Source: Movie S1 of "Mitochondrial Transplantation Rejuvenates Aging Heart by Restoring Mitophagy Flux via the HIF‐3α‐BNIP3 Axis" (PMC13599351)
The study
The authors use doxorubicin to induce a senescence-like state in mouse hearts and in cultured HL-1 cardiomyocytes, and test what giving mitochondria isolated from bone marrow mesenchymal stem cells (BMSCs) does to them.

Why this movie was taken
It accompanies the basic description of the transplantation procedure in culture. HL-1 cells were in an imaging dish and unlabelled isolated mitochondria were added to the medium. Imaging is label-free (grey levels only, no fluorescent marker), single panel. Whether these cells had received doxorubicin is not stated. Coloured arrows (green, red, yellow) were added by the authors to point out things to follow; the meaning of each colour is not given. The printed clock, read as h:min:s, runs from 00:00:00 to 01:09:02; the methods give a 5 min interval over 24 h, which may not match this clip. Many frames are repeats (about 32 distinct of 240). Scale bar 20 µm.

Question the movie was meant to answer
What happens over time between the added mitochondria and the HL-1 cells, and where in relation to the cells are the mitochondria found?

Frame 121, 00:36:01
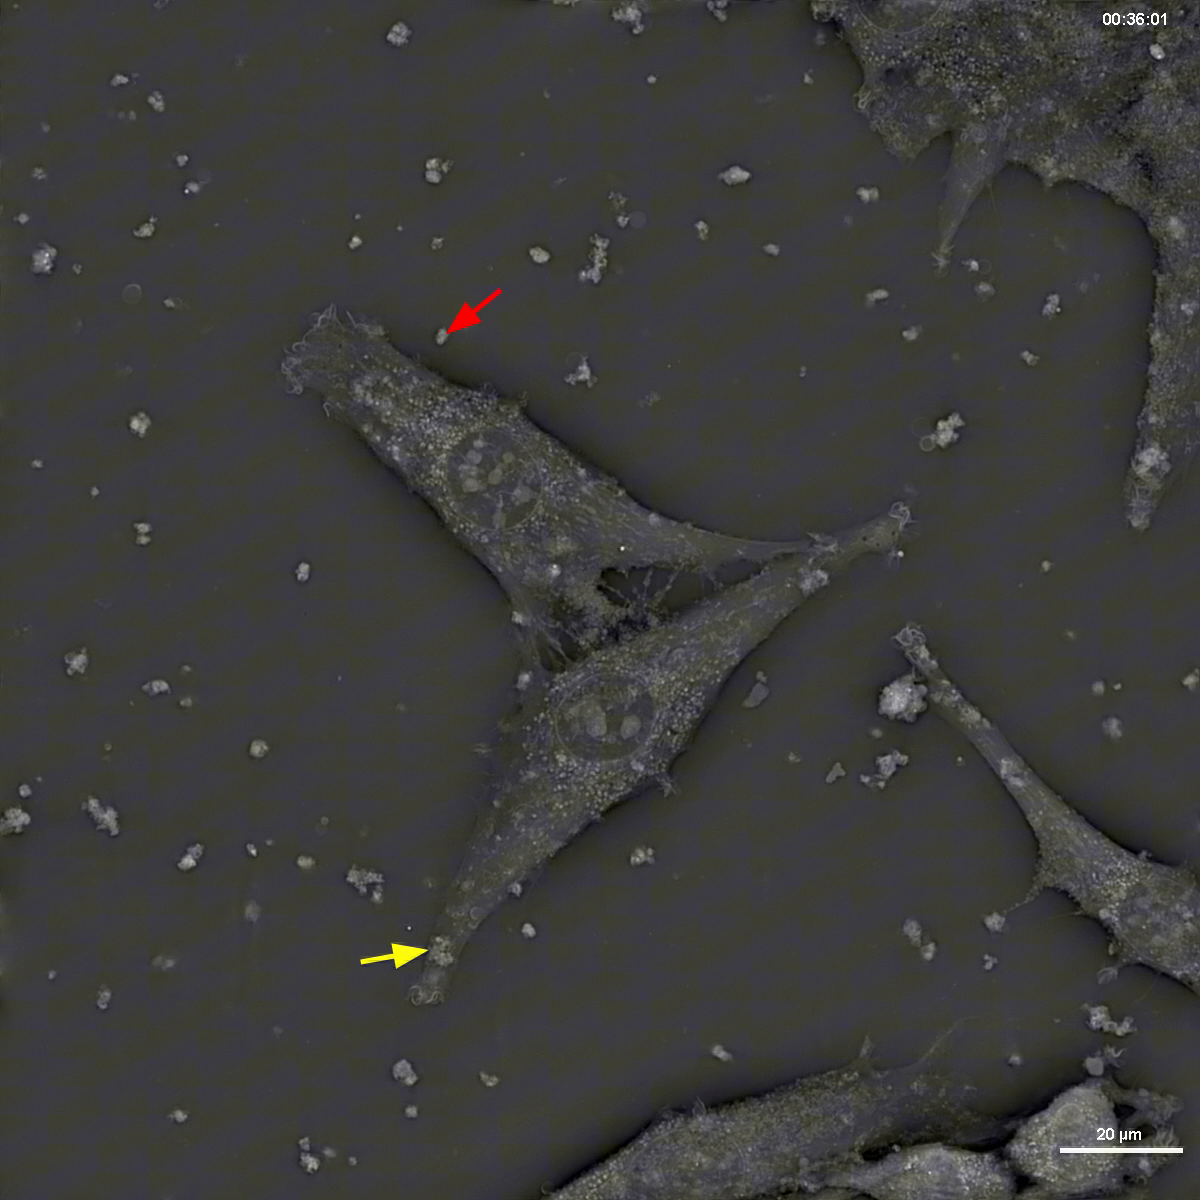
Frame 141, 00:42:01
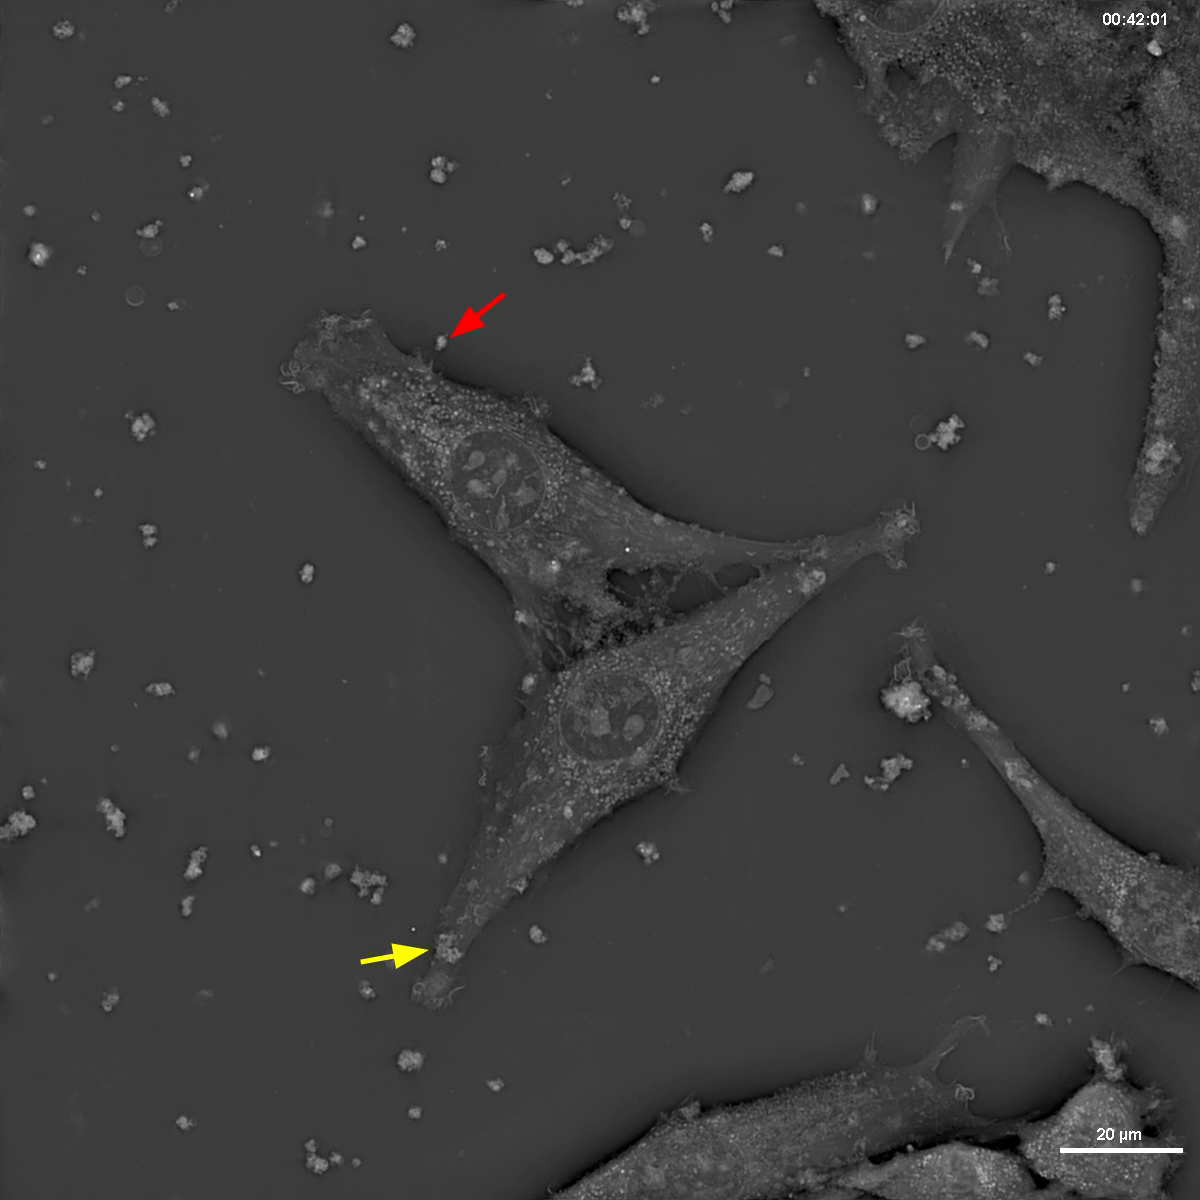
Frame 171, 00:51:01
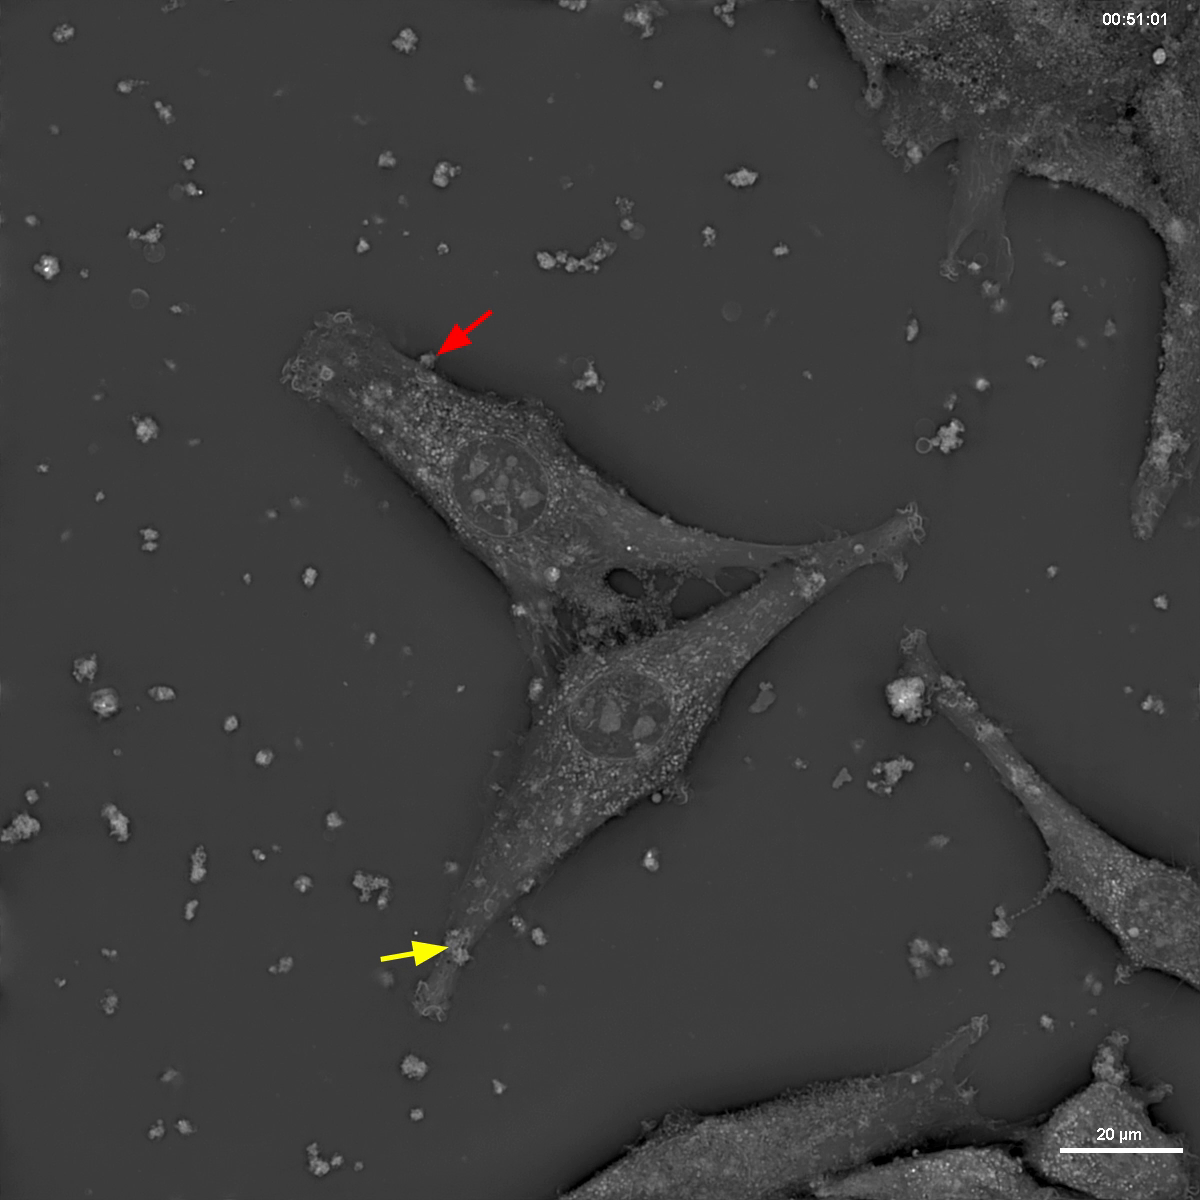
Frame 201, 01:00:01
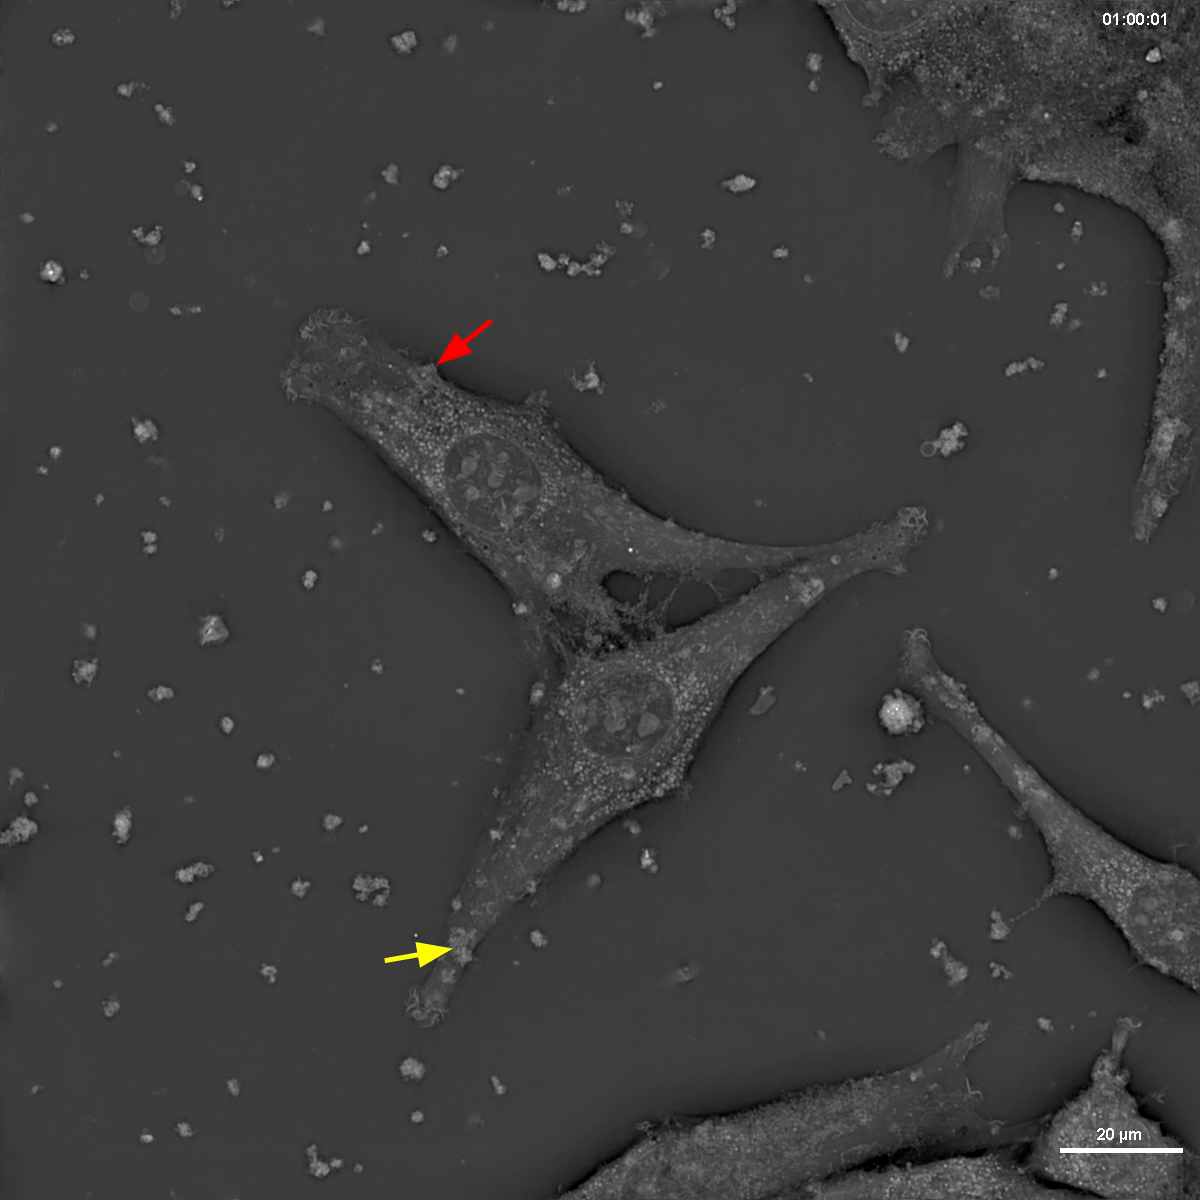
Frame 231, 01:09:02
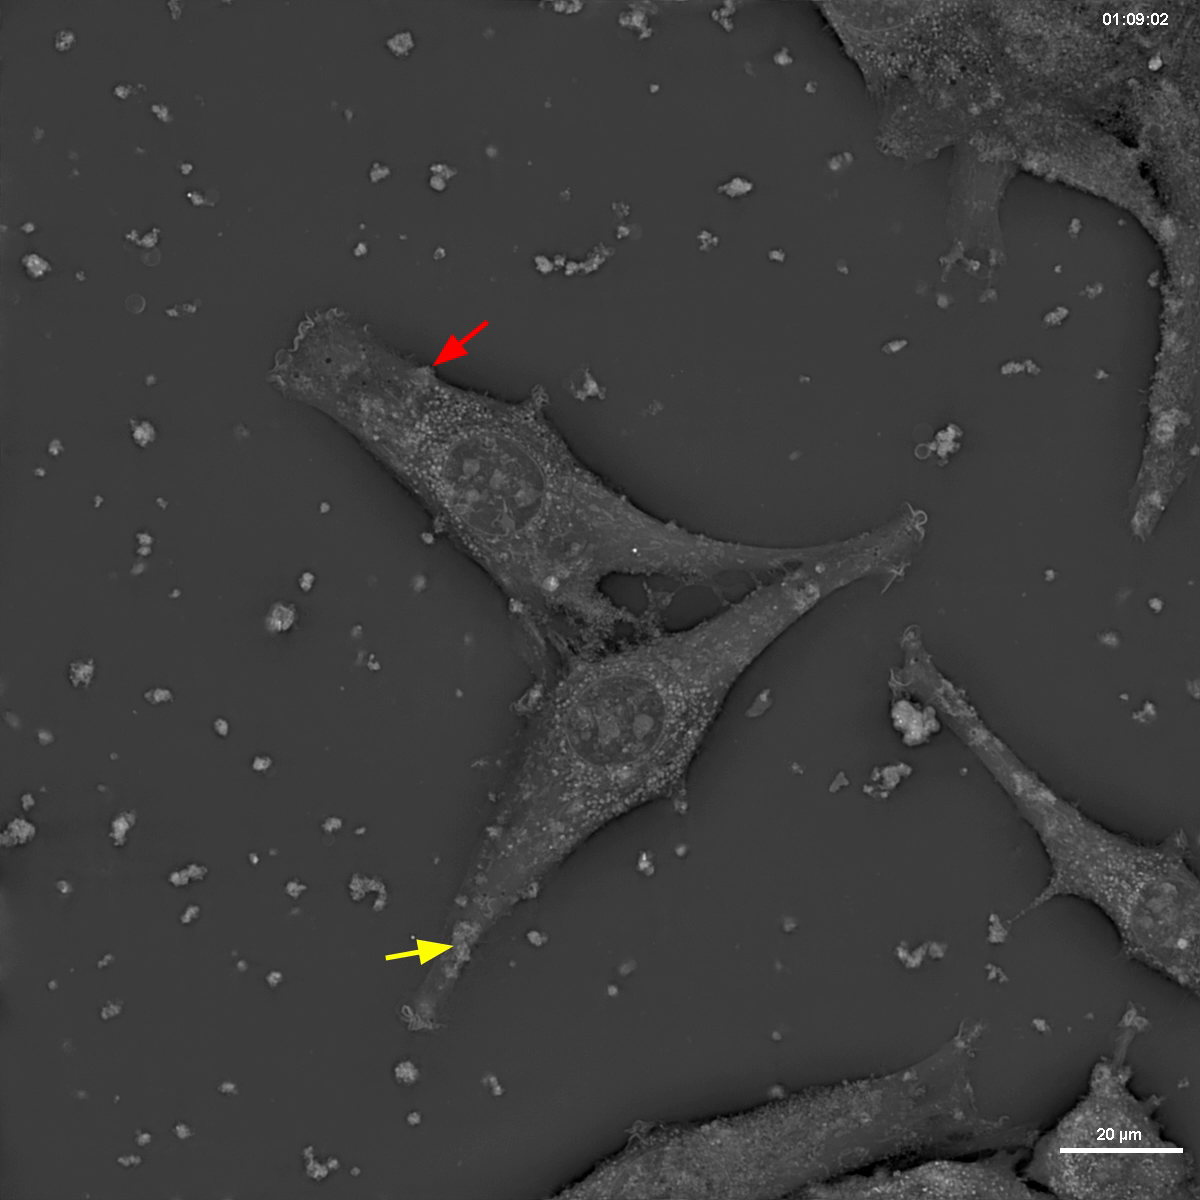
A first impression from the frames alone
Later cargo catches up with earlier, nearly stalled cargo in two processes of one cell. Seen: in the far process a round body leaves the ruffles and slows from about 1 to 0.45 to 0.3 µm/min as it nears the clump caught in the first minutes, which hardly moves. In the pointed process a smaller bright body follows the arrowed cluster until they nearly touch by 69 min. Inference: each process may have a collecting zone behind its ruffles, where fast retrograde actin flow gives way to slower flow or where an endocytic compartment holds cargo. A collecting zone would set where donor organelles accumulate before any entry to the cell body. Alternatives are narrowing of the process, or the late bodies being native vesicles whose arrival from outside was not seen.

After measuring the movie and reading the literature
Captured particles slow as they travel rearward
In three thin processes of two or three cultured heart-muscle-line cells, nine of nine followed bodies moved inward from the ruffled tip at about half a micrometre per minute and then nearly stopped, so newcomers closed in on earlier ones without overtaking, but they rested at many different distances, which argues against a single collecting spot.

The cause is untested. The movie has no actin, adhesion or endosome marker, no inhibitor and no depth information, and no other movie exists. What follows about motion is measured; what follows about mechanism is inference.

Unlabelled particles from a mitochondrial preparation drift down around HL-1 cells, and ruffled process tips catch them. The claim was that late cargo catches up with nearly stalled cargo in two processes, perhaps in a collecting zone.

The catching-up is real in both. After drift correction, the round body in the far process slows from 0.92 to 0.47 to 0.24 µm/min while the earlier clump creeps at 0.06-0.11; their gap falls from 14.1 to 5.1 µm. In the pointed process the follower slows from 0.67 to 0.19 and ends 3.5 µm from the near part of the cluster. Two qualifications: the round body ends beside the clump, still moving, and the whole pointed cluster is not stalled, so the gap to its centre is flat after 60 min.

The early cargo was fast at first too. Nine of nine tracks in three processes start at 0.35-0.75 and end at 0.02-0.24 µm/min, and nine of nine pairs keep their order. Catching up needs no special meeting place if everything starts fast and slows. Two cases limit this: a body on the upper cell's broad front did not clearly slow, and a blob that landed on a shaft's side lies bodyward of an earlier cluster. The claim covers tip-caught bodies in these three processes only.

A single collecting zone is not supported. Last positions range from 10.8 to 30 µm behind the ruffles; three nearly stopped clumps in one process sit at about 16, 20 and 30 µm at once. A fast region followed by a slow one fits. I favour retrograde actin flow (about 65%): in REF-52 cells it falls from 0.8 to 0.06 µm/min, and bound beads move with actin. Against a pure position rule, time since capture predicts speed better than distance, though the two rise together, so slowing on engulfment remains open.

Identity is weak. The smooth round body may be a native vesicle. The follower probably came from outside, but its capture was not seen directly.

The paper describes the movie only as mitochondria entering the cell; the Figure S1B image could not be opened. Uptake through actin, ruffles and macropinosomes is published. What is left as new is small: this slowing and order for particles of a mitochondrial preparation, in one field.

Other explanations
1. Slowing with engulfment or entry to an endocytic compartment (about 25%, may coexist). For: age predicts speed; dark round vesicles like macropinosomes form in the same ruffles and the round body first lies beside one. Against: large textured clumps slow in the same way; inside and outside cannot be told apart.
2. Narrowing or jamming against earlier cargo (under 10%). Against: first clumps slow with nothing visible ahead and resting clumps keep gaps of several µm. Not excluded for the follower's last minutes.
3. Late bodies are native vesicles (round body about 45%, follower about 10-15%; both are judgements). The round body is smooth, about 1.6 µm wide, unlike the textured clumps, and its arrival was not followed; a bright dot at the side ruffle at 36 min and a bright patch at 42 min cannot be linked to it. The follower is textured; particles float near the tip at 45 and 51 min and a bright patch is in the ruffles at 54 min. If native, the motion stays real but 'cargo catching cargo' fails for that process.
4. Stage drift, repeated frames or hand-placed arrows (under 2%): drift corrected, settled particles stay put, unarrowed bodies show it.

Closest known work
Nearest: PMC2535565 (passages opened): fast-to-slow retrograde flow boundary set by nascent adhesions; 0.5-7 µm/min in the lamellipodium, 0.05-2.5 in the lamellum, 0.8 to 0.06 in REF-52. Same: size and pattern of slowing. Differs: actin and phase features in spreading cells, not donor mitochondria. LEFT AS NEW: only that particles of a mitochondrial preparation show this slowing, and keep order, in 3 processes of HL-1 cells.
PMC5299216 (passages opened): bead on the lamellipodium moves at the speed of actin; slows at the back of the lamellipodium. Differs: beads in 3T3 cells, faster (about 2.8 µm/min).
PMC4190914 (passages opened): time-lapse of labelled isolated mitochondria, uptake in 1-2 h then perinuclear accumulation; macropinocytosis proposed. No speed profile in passages read.
PMC5634993 (passages opened): ruffles contact isolated mitochondria, later in macropinosomes and motile vesicles. No queue or deceleration in passages read.
PMC4434813 (passages opened): cytochalasin D, not EIPA, blocks uptake by cardiomyocytes. Endpoint counts.
PMC2518865 (abstract only): virus particles carried along actin-rich protrusions.

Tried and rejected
Common stopping distance: rejected (10.8-30 µm). Speed as a function of distance alone: age does better, not separable. 'Every new arrival stops tipward of the last': narrowed to tip-caught bodies, because a side-landed blob breaks it. Slowing at every edge: narrowed to thin processes, because the green-arrowed body did not clearly slow. Automatic tip detection failed in several frames and was replaced by linear tip motion and read-off ruffle edges; distances carry an estimated 1-2 µm error. Linking the 36-min dot to the round body: one frame only. Linking the 45-min particle to the follower: a 51-min particle is equally possible. Far process belonging to the lower cell: uncertain, the upper cell's tail lies against it. Figure S1B image: not obtainable.

